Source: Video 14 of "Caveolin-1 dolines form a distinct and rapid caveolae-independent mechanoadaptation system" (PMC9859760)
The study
The authors use mouse embryonic fibroblasts (MEFs) lacking PTRF (cavin-1), a protein needed together with caveolin-1 (Cav1) to build caveolae. They put back Cav1 alone or together with PTRF, and test how the plasma membrane responds to mechanical and chemical challenges.

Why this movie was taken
It is the PTRF-containing control of a pair; the companion movie shows cells given Cav1-GFP and empty vector. PTRF-knockout MEFs were co-electroporated with Cav1-GFP and PTRF and treated with 10 mM methyl-β-cyclodextrin, which removes cholesterol, for 20 min. Single panel, green only: Cav1-GFP, imaged by TIRF (488 nm excitation, 100× objective), so only signal within about 110 nm of the coverslip is seen. PTRF is not labelled in this view. The methods give 840 ms per frame for TIRF movies, but many frames in the file are repeats, so real timing is uncertain. It is not stated whether the drug is present from the first frame. No clock or scale bar is visible.

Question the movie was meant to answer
How do Cav1-GFP clusters at the cell surface behave during cholesterol removal when PTRF is present?

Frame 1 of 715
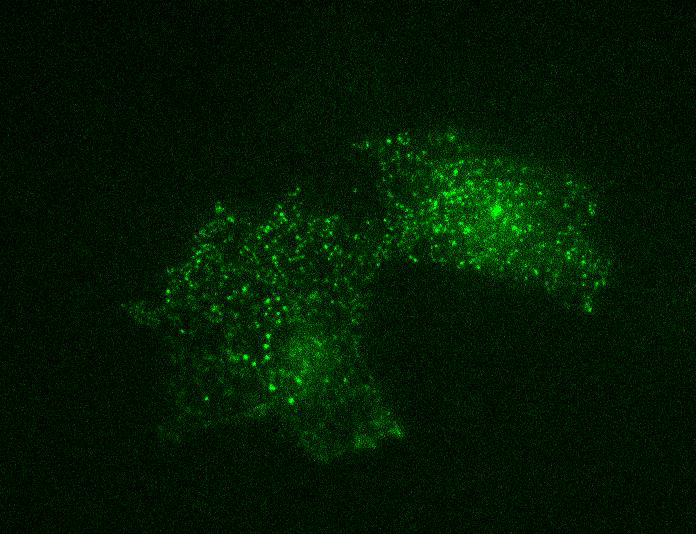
Fibroblasts store spare plasma membrane in caveolae, cholesterol-rich pits about 60–80 nm wide. From other work, caveolin-1 inserts into the inner leaflet and oligomerises, and cavin-1 (PTRF) coats these oligomers to stabilise the pit. These knockout MEFs have received both Cav1-GFP and PTRF, so they should be able to rebuild caveolae. Methyl-β-cyclodextrin strips cholesterol, which the caveolin–cavin assembly depends on, so the experiment asks whether the clusters hold, disperse or leave the surface.

At this point Cav1 is concentrated in hundreds of discrete puncta at or just above the adherent membrane of what are probably two neighbouring cells, with a fainter haze of signal between them. The small, fairly uniform spots fit single caveolae or small groups, while the larger, brighter ones could be caveolar clusters or Cav1-carrying vesicles close to the membrane; TIRF cannot separate these, and PTRF is unseen. Some puncta line up in short rows or along the cell margin, perhaps following the cytoskeleton. The haze is strongest under the cell centres and may be dispersed Cav1 or out-of-focus internal pools, such as Golgi. Cav1 is therefore still well clustered, but since drug timing is unstated, this may not be an untreated baseline.

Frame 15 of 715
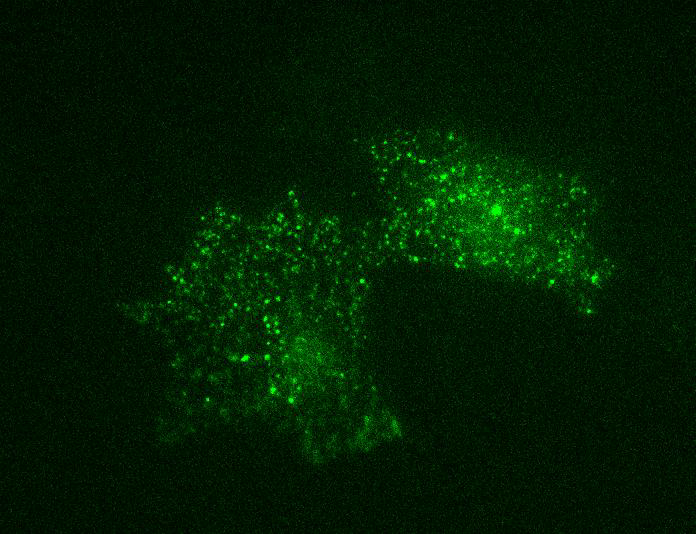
Cav1 stays packed in discrete clusters over this short interval. Puncta remain abundant in both cells, and the haze between them does not clearly rise, so there is no sign yet of widespread coat disassembly. The clusters do not all behave alike. Several of the brightest, including the large one in the upper cell and members of the row beside the lower cell's central haze, hold nearly the same positions, as expected for caveolae that are tethered, perhaps by cortical actin. Many smaller puncta have shifted or been replaced, and a bright one now sits on the lower cell's inner margin. These could be Cav1 vesicles moving near the membrane, clusters sliding within it, or clusters entering and leaving the TIRF layer. With timing uncertain, their speed cannot be judged.

At the lower cell's far lobe, the diffuse signal has become patchier and more streaked, probably because this thin edge is changing its contact with the coverslip. None of this can yet be attributed to cholesterol loss.

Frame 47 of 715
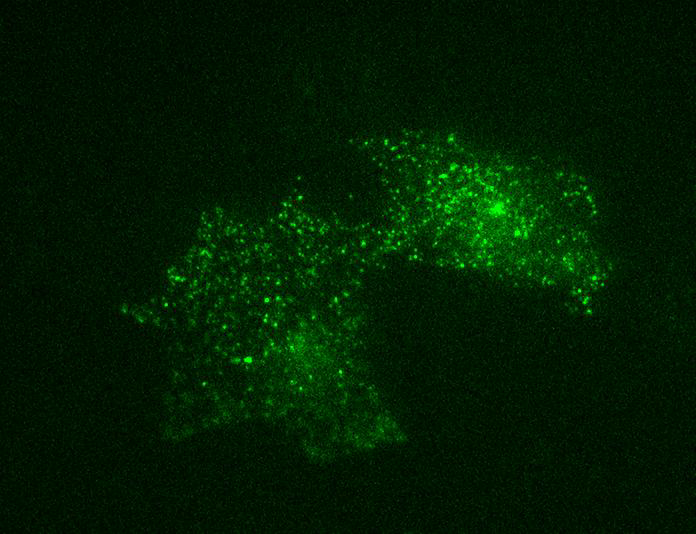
Cav1 remains clustered, but the lower cell is losing some of its largest Cav1 structures from the layer near the coverslip. Beside its central haze, two bright spots and one of their neighbours disappear at different times, while a group just above them and the elongated bright structure nearby stay in place. This selective loss argues against a simple focus shift. Those spots were therefore less firmly held than my last note suggested. They were probably Cav1-carrying vesicles or endosomes moving deeper, though disassembly of caveolar clusters is possible; no clear local spread of Cav1 accompanies their loss.

The upper cell keeps its large central structure and dense small puncta. Its surrounding haze looks slightly stronger, too little to show that Cav1 is being released. Small puncta keep rearranging where the cells meet and along the lower cell's inner margin, suggesting that Cav1 carriers or the membrane edge are moving. Widespread dispersal is still not evident, and a cholesterol effect cannot be assigned.

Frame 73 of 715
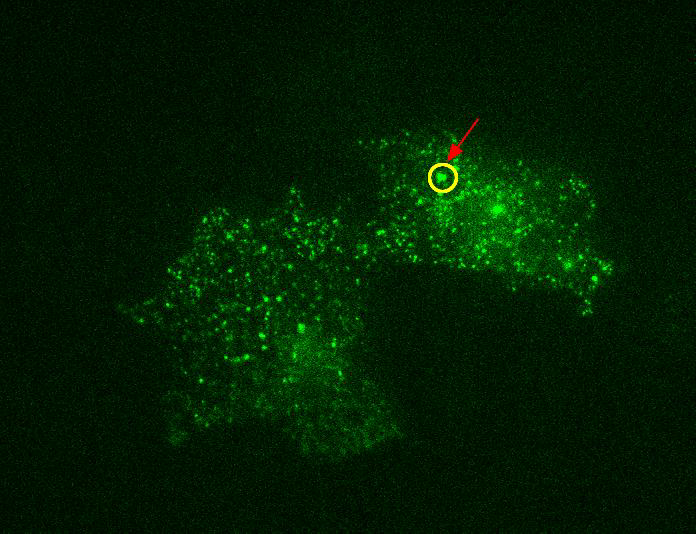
The upper cell builds up a large, bright Cav1 structure near its upper margin, which the authors mark with a circle and arrow. A smaller, dimmer spot already sits at this exact place when the interval opens; its signal stays level at first, then rises by more than half in the later part without the spot moving. Growth of one existing assembly, probably caveolae joining a cluster or Cav1 being added to a docked endosome, therefore fits better than a new carrier arriving, although a body settling closer to the coverslip would also brighten. A neighbouring spot nearer the margin flares and fades as the marked one grows, but I cannot follow it in, so the source is open.

The lower cell shows gain and loss together. A bright spot becomes established at the top of its central haze, while the elongated structure that had stayed in place dims and thins, so it too is not permanent. Cav1 is therefore still clustered but redistributing into fewer, larger structures in places, without a clear rise in diffuse signal. Cholesterol removal might promote this, but ordinary caveolar traffic could look the same.

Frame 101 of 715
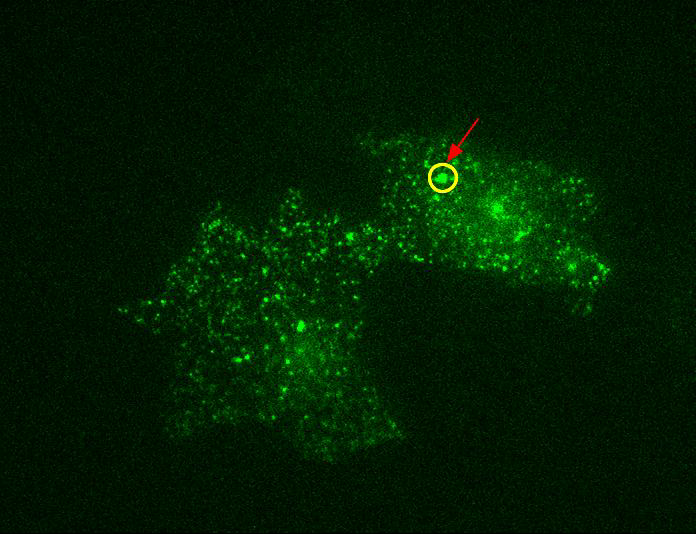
Cav1 is building up in a few long-lived structures while the small clusters around them keep turning over. The circled structure in the upper cell stays in place but is not static: it dims and becomes irregular midway, then recovers to look larger and brighter than before. The spot above the lower cell's central haze brightens more steadily and elongates. Another elongated structure emerges beside the upper cell's bright centre, and a bright spot appears near the cell–cell contact late on.

Staying in place while gaining signal fits docked endosomes or caveolar clusters receiving more Cav1, but the circled structure's dip and recovery could equally be one compartment shifting in depth within the TIRF layer. No feeding puncta can be followed into either.

The lower cell's far lobe now shows more discrete puncta, probably through closer contact with the coverslip. Small puncta remain abundant and the haze does not clearly spread, so wholesale caveolar disassembly is still not evident. Whether cholesterol loss drives this accumulation remains unresolved.

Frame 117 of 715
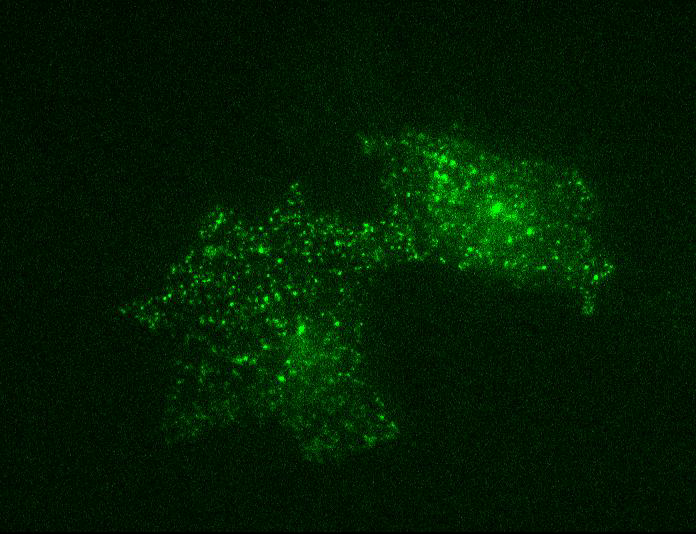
The upper cell's marked Cav1 structure does not last as a single compact body. It dims and turns irregular, then bright Cav1 reappears as a group of spots at the original site and just toward the cell margin, and these end as several smaller, separate puncta. A caveolar cluster or tubular endosome may be breaking up, or other Cav1 carriers may be arriving beside it; no fragment can be followed continuously. Cav1 stays in discrete spots here without an obvious spreading halo, which gives no support to its coats dissolving into the membrane.

The steady accumulation I described was therefore partly temporary. The bright spot near the cell–cell contact goes early, and the elongated structure beside the upper cell's centre fades, leaving compact puncta nearby. The spot above the lower cell's haze persists but narrows, while the upper cell's central structure holds. Larger Cav1 assemblies thus seem dynamic while small clusters remain plentiful, and a cholesterol effect is still unproven.

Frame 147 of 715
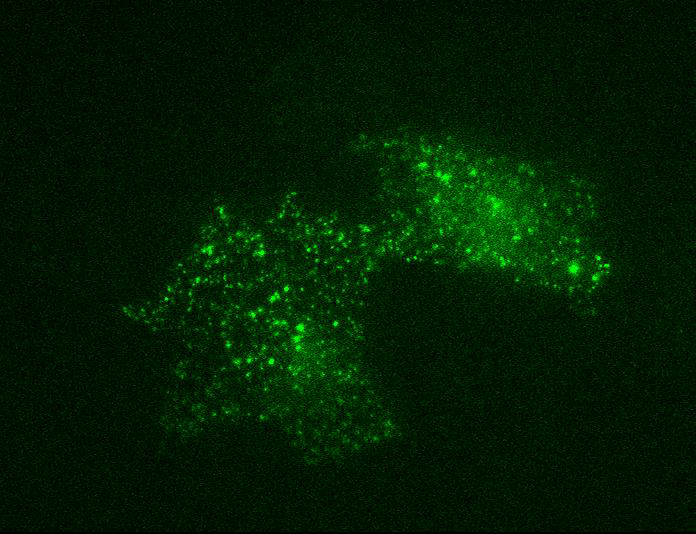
The upper cell regathers Cav1 into a large structure near its far tip while the thin projection there loses signal. The site is dim as the interval opens, then becomes broad and blurred, and ends as one of the cell's brightest spots. A similar body stood at this place shortly before, so this is a return rather than a first appearance. A Cav1-carrying endosome moving up and down within the TIRF layer would fit best, though caveolae regrouping at a fixed site would also do. The projection flickers before nearly vanishing, so it may have retracted or lifted from the coverslip.

Elsewhere in this cell, small puncta lose contrast and the long-lived central structure dims by the end. This could hint at Cav1 leaving clusters, but the haze between puncta does not rise and the puncta look broader, so blur from the cell lifting slightly is the better reading. The lower cell argues against general dispersal: its small puncta remain plentiful, including in the far lobe, and bright spots persist beside its central haze, ending in a short row. A cholesterol effect remains possible but unproven.

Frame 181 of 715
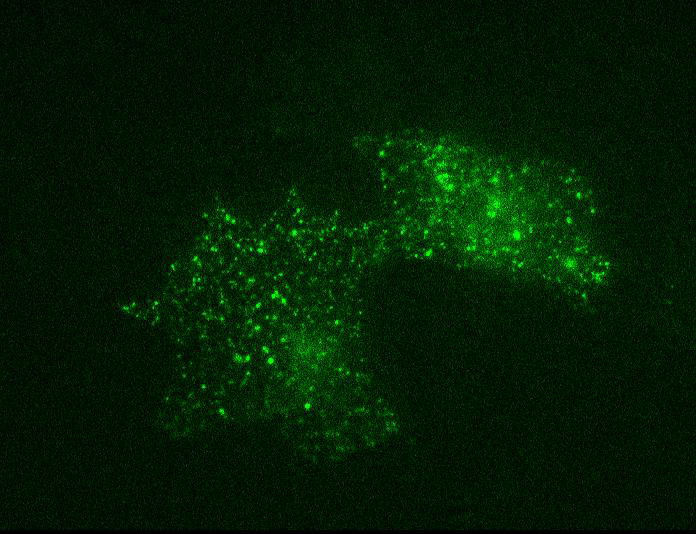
Cav1 clusters are turning over without a net loss of clustered Cav1 at the surface. In the lower cell, the bright spots above the central haze go one after another: the smaller companions fade early, and the main spot shrinks, flickers and is gone by the end. The haze there shows no matching surge, so a Cav1 carrier moving deeper fits at least as well as a coat falling apart. Over the same period another bright spot appears below the haze and stays, while the paired spots on its other side hold position, probably tethered.

The upper cell again shows many distinct puncta, including along its margin near the contact, and a bright spot beside its persistent central structure. This return supports my reading that the earlier softening was changing membrane contact or depth, not Cav1 leaving clusters. The large structure near its far tip brightens further toward mid-interval, then ends dim and blurred, as a compartment shifting in depth might. Cav1 assemblies are holding overall, consistent with PTRF stabilisation, but drug timing remains unknown.

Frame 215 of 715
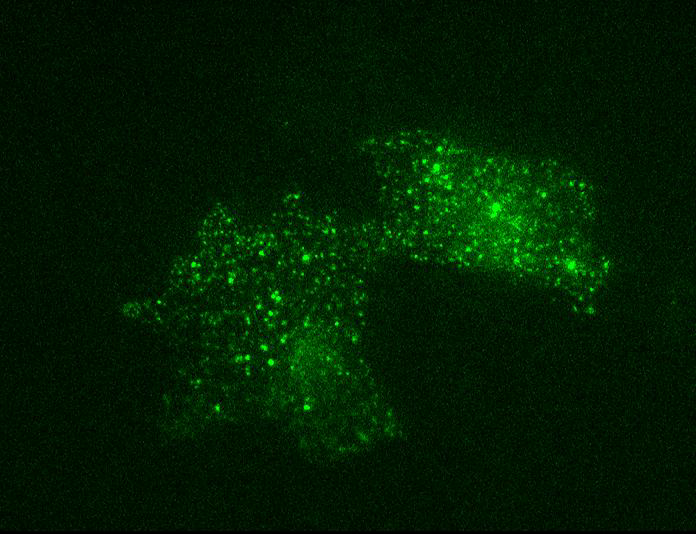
Most Cav1 still sits in discrete clusters, and the larger assemblies persist to very different degrees. In the lower cell, the paired spots beside the central haze and the spot below it hold position throughout, strengthening the case that these are tethered. In the upper cell, the marked site near the margin collects bright Cav1 early, loosens into smaller puncta, then ends with a compact bright spot. Such repeated gathering and loosening at one site makes irreversible break-up unlikely; caveolae regrouping or an endosome shifting in depth would both fit. The bright spot beside the central structure dims, while the far-tip structure sharpens again.

The lower cell's edge is also changing: its outlying pointed projection ends as a blunter, hazier patch, and one marginal spike rounds off, probably through retraction or weaker adhesion. Its far lobe looks more diffuse, but lifting from the coverslip could blur puncta there without releasing Cav1. Neither change can be tied to cholesterol loss.

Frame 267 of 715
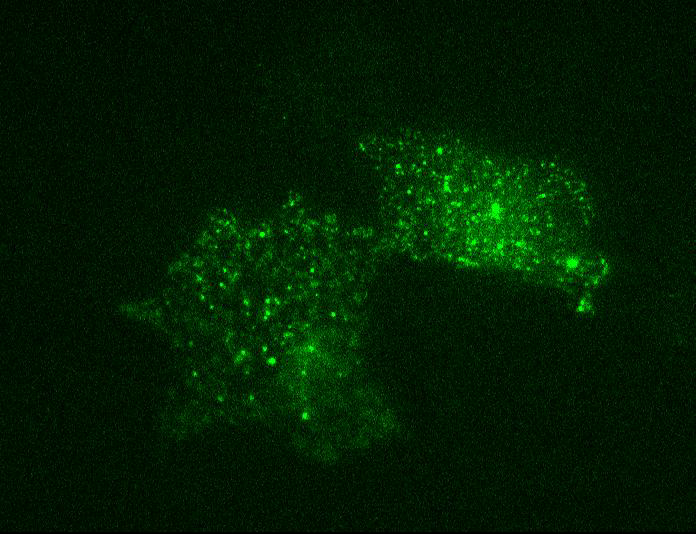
The lower cell is losing some of its discrete Cav1 puncta near the coverslip, so its clustered pool no longer looks as steady as I described earlier. Between the central haze and the cell contact, and along the inner margin, sharp puncta gradually give way to fainter, blurred texture. Cav1 leaving small clusters would fit, but so would the membrane lifting slightly: the far lobe and pointed projection are hazy too. The upper cell stays densely punctate, and the bright spots beside the lower cell's haze remain compact, so neither focus loss nor coat disassembly is general.

Several puncta above those spots draw into a short, beaded row, then loosen by the end. They are probably Cav1 carriers or caveolae aligned along a cytoskeletal fibre, which is unseen here.

At the upper cell's marked site, bright Cav1 splits into small puncta, briefly regathers, then is lost as a compact body. The central and far-tip structures persist, probably as more stable compartments.

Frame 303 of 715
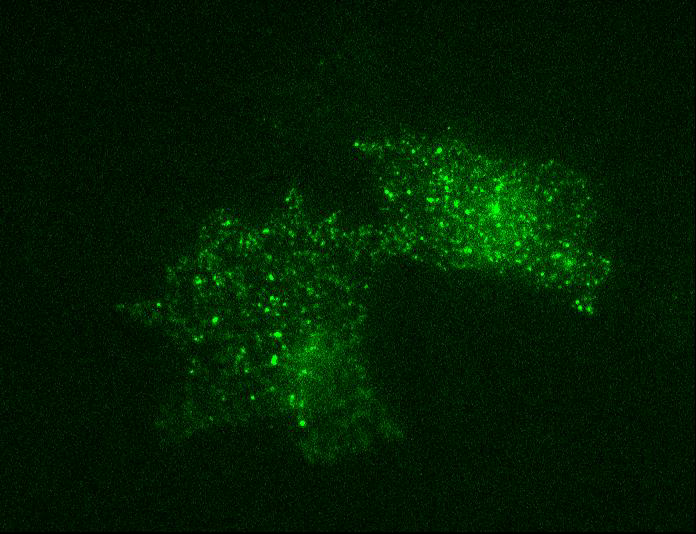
Much of the lower cell's Cav1 reappears as sharp, small puncta, so most of the loss I described last time was not lasting. Its fine clusters first blur further, then return abruptly in the last third of the interval. Recovery is nearly complete toward the cell contact but only partial along the inner margin. Because the upper cell's puncta also soften slightly and sharpen with the same timing, a shared focus change probably contributed. So sudden and broad a return weakens the case that those caveolar coats had dissolved, though it does not rule out slower cholesterol effects.

The larger assemblies still change individually. One of the paired spots beside the lower cell's haze separates from its partner, while the other stays and elongates, so only part of that pair looks tethered. The spot below the haze vanishes, then a similar one returns nearby, perhaps the same compartment shifting in depth. The upper cell's far-tip structure fades to a hazy patch among small puncta even as the rest sharpens, which fits a Cav1 endosome moving deeper or a caveolar cluster loosening. Its central structure persists.

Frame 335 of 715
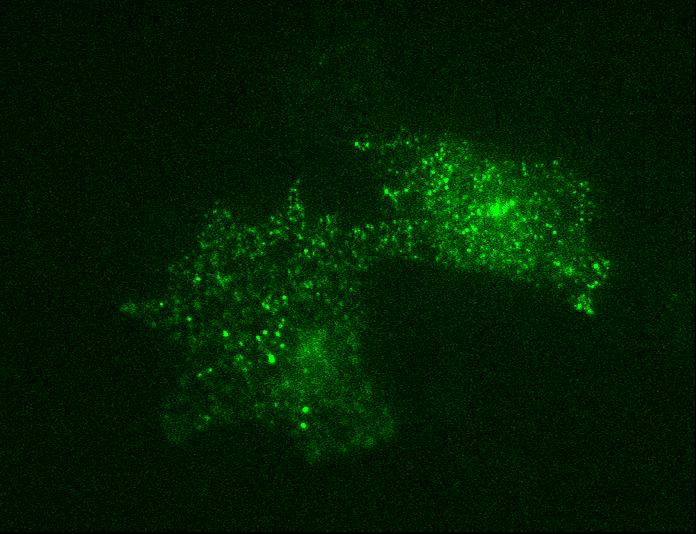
Cav1 is shifting toward smaller puncta in the upper cell, while the lower cell keeps a few large assemblies. Near the upper cell's marked site, bright compact bodies appear early, then give way to a scatter of fine puncta. Caveolar clusters loosening would fit, as would larger Cav1 carriers moving deeper. Its central structure stays and ends broader and more irregular, perhaps as nearby carriers collect there. Fine puncta remain dense without a clear surge in haze, so the coats do not appear to be dissolving wholesale.

In the lower cell, the large spot beside the haze persists as small puncta gather around and above it, probably carriers or caveolae on a shared cytoskeletal track. Below the haze, the bright spot gains a stable companion from about mid-interval, suggesting a local docking site. Toward the inner margin, puncta stay soft throughout, without clearly worsening, while the far lobe sharpens slightly. Such lasting local softness could be weak membrane contact or fewer clusters, which I cannot separate here. A cholesterol effect is still unproven.

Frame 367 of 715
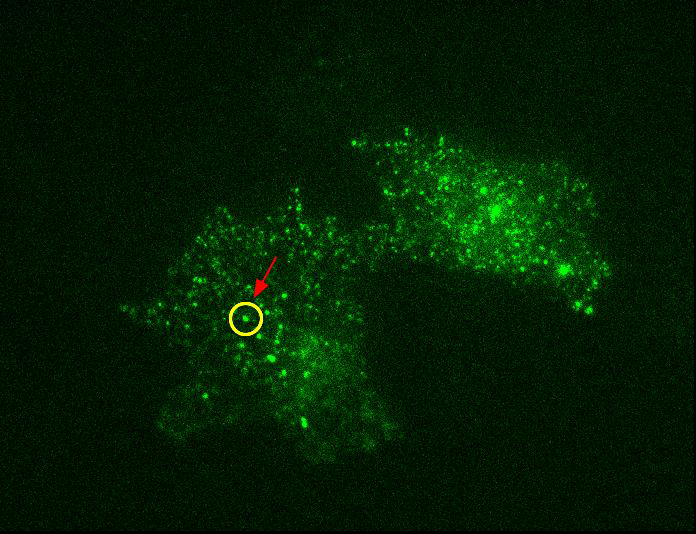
Cav1 is gathering again into a few larger bodies while small clusters persist in both cells. In the lower cell, a compact Cav1 spot, now circled by the authors, becomes clear early between the cell contact and the bright spot beside the haze, then holds its position. A newly docked carrier or caveolar cluster held by the cortex would fit. Nearby, another spot creeps toward that established neighbour without joining it, probably a carrier moving along a cytoskeletal track.

Below the haze, the companion I called stable vanishes early, and the remaining spot later lengthens. The two may have come too close to resolve, or a different carrier may have arrived; fusion is not shown. In the upper cell, the far-tip structure progressively regathers as a large bright body, and a spot forms beside the persistent centre. The far tip's recovery makes irreversible coat loss there unlikely. Haze does not clearly spread, but recurrent gathering could be ordinary traffic as easily as a cholesterol response.

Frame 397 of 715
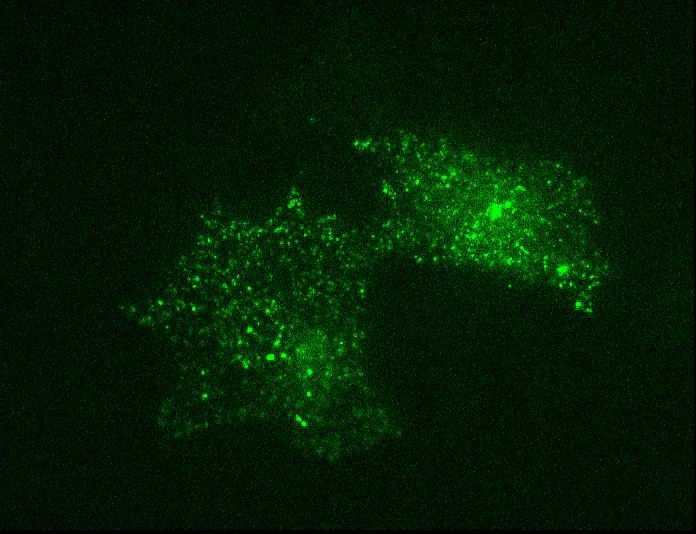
The lower cell's circled Cav1 structure does not survive as one body, so the stable cortical hold I suggested was short-lived. It first looks broader, then gives way to several small, dimmer puncta at the same site, and soon little distinct signal is left inside the circle. This order fits a caveolar cluster separating into smaller units that then drift away, much as at the upper cell's marked site. A Cav1 endosome tubulating or moving deeper remains possible, since no fragment can be tracked. No local halo marks Cav1 dissolving into the membrane.

Other assemblies behave differently. The large spot beside the haze keeps its place and gains a close partner that stays separate, and below the haze the elongated body ends as two touching spots. Small puncta become sharper along the lower cell's inner margin, in its far lobe and in its pointed projection, while those nearer the contact change little. This favours restored membrane contact at the thin edges over permanent loss. The upper cell's centre and far-tip structures persist. Cav1 is redistributing among clusters, with cholesterol's role unresolved.

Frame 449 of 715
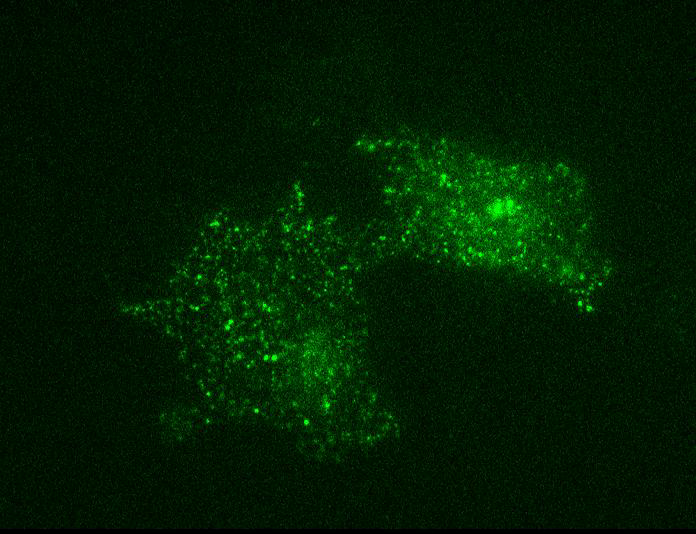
Cav1 carriers or caveolar clusters in the lower cell assemble into a row and come apart again without merging. Beside the haze, the large spot and its partner are joined by others until a curved, beaded chain forms about mid-interval; it then loosens, leaving two separate spots of similar brightness. A similar row formed and loosened near here earlier, so this is probably a recurrent docking site or cytoskeletal track. Because the spots stay resolved, tethering fits better than fusion.

Below the haze, the touching pair separates or is replaced, ending as one compact spot. The far lobe regains more discrete puncta and the pointed projection stays beaded, which argues that their earlier blurring was not permanent Cav1 loss.

In the upper cell, the central structure broadens into several lobes, as if carriers are crowding there, while the far-tip body persists until late and then fades to haze. Its small puncta look somewhat softer, but without a clear surge in diffuse signal, so coat disassembly is not shown.

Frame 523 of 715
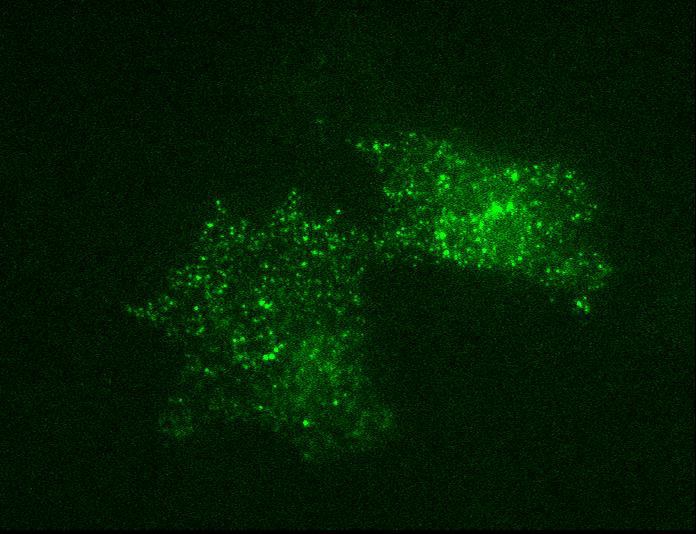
Cav1 keeps regrouping at the same docking site in the lower cell. Beside the haze, the two separate spots are joined by others into a curved chain early on, which then contracts to a short slanting row of resolved spots. This third cycle strengthens the case for a local tether or cytoskeletal track. Just above, a second group follows its own cycle: a close pair or short row of spots is there from the start, spreads into separate puncta late in the interval, then draws together again as a bright, elongated body. Carriers or caveolae are probably held near one another there without merging for good. The compact spot below the haze holds throughout.

The upper cell's centre resolves into a large body with a close companion, supporting crowding over fusion. By the end, larger bright spots stand out between this centre and the cell contact, and near the outer margin, suggesting renewed clustering.

Meanwhile, the lower cell's puncta around and below the haze soften modestly. Cav1 could be leaving small clusters there, but earlier recoveries favour local membrane lifting. With the upper cell sharp, general coat disassembly is not supported, and cholesterol's role remains unresolved.

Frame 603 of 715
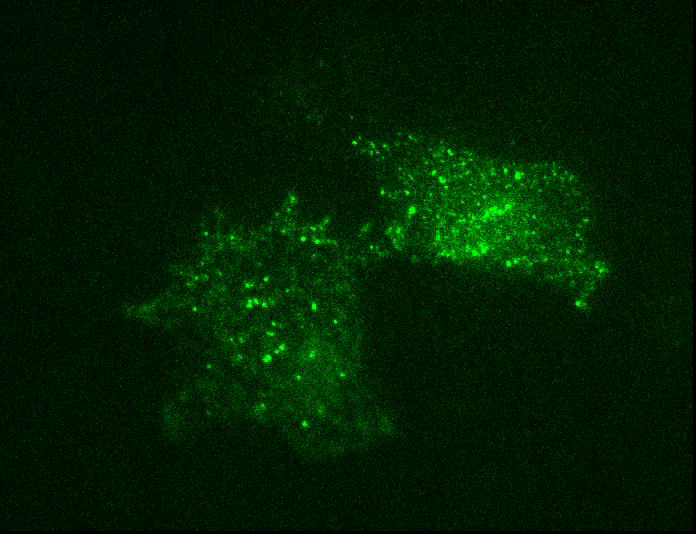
The lower cell shows far fewer sharp, small Cav1 clusters near the coverslip while its larger ones persist. The change spreads stepwise from around the haze toward the cell contact and outer margins, without the recovery seen earlier. Cav1 now fills the pointed projection and marginal spikes as smooth haze instead of beads. Some caveolae may be disassembling and releasing Cav1 into the membrane, but the remaining small puncta also look broader, as blur would make them and as coat loss alone would not. The spots beside and below the central haze stay compact, which does not exclude a focus or lifting change: if they are endosomes lying slightly deeper, they could stay sharp while surface caveolae blur. Defocus or weaker adhesion is therefore at least as likely as Cav1 release.

Just above the docking site, the elongated body gives way to a group of separate spots, consistent with clustering without fusion. The upper cell keeps many puncta and its haze is steady, but its central structure becomes a slanting row, and a spot near its contact-side margin brightens and holds. Late on, its margin at the contact breaks into patches with dark gaps, probably through retraction or detachment. Cholesterol loss could produce these changes, but is not shown to be the cause.

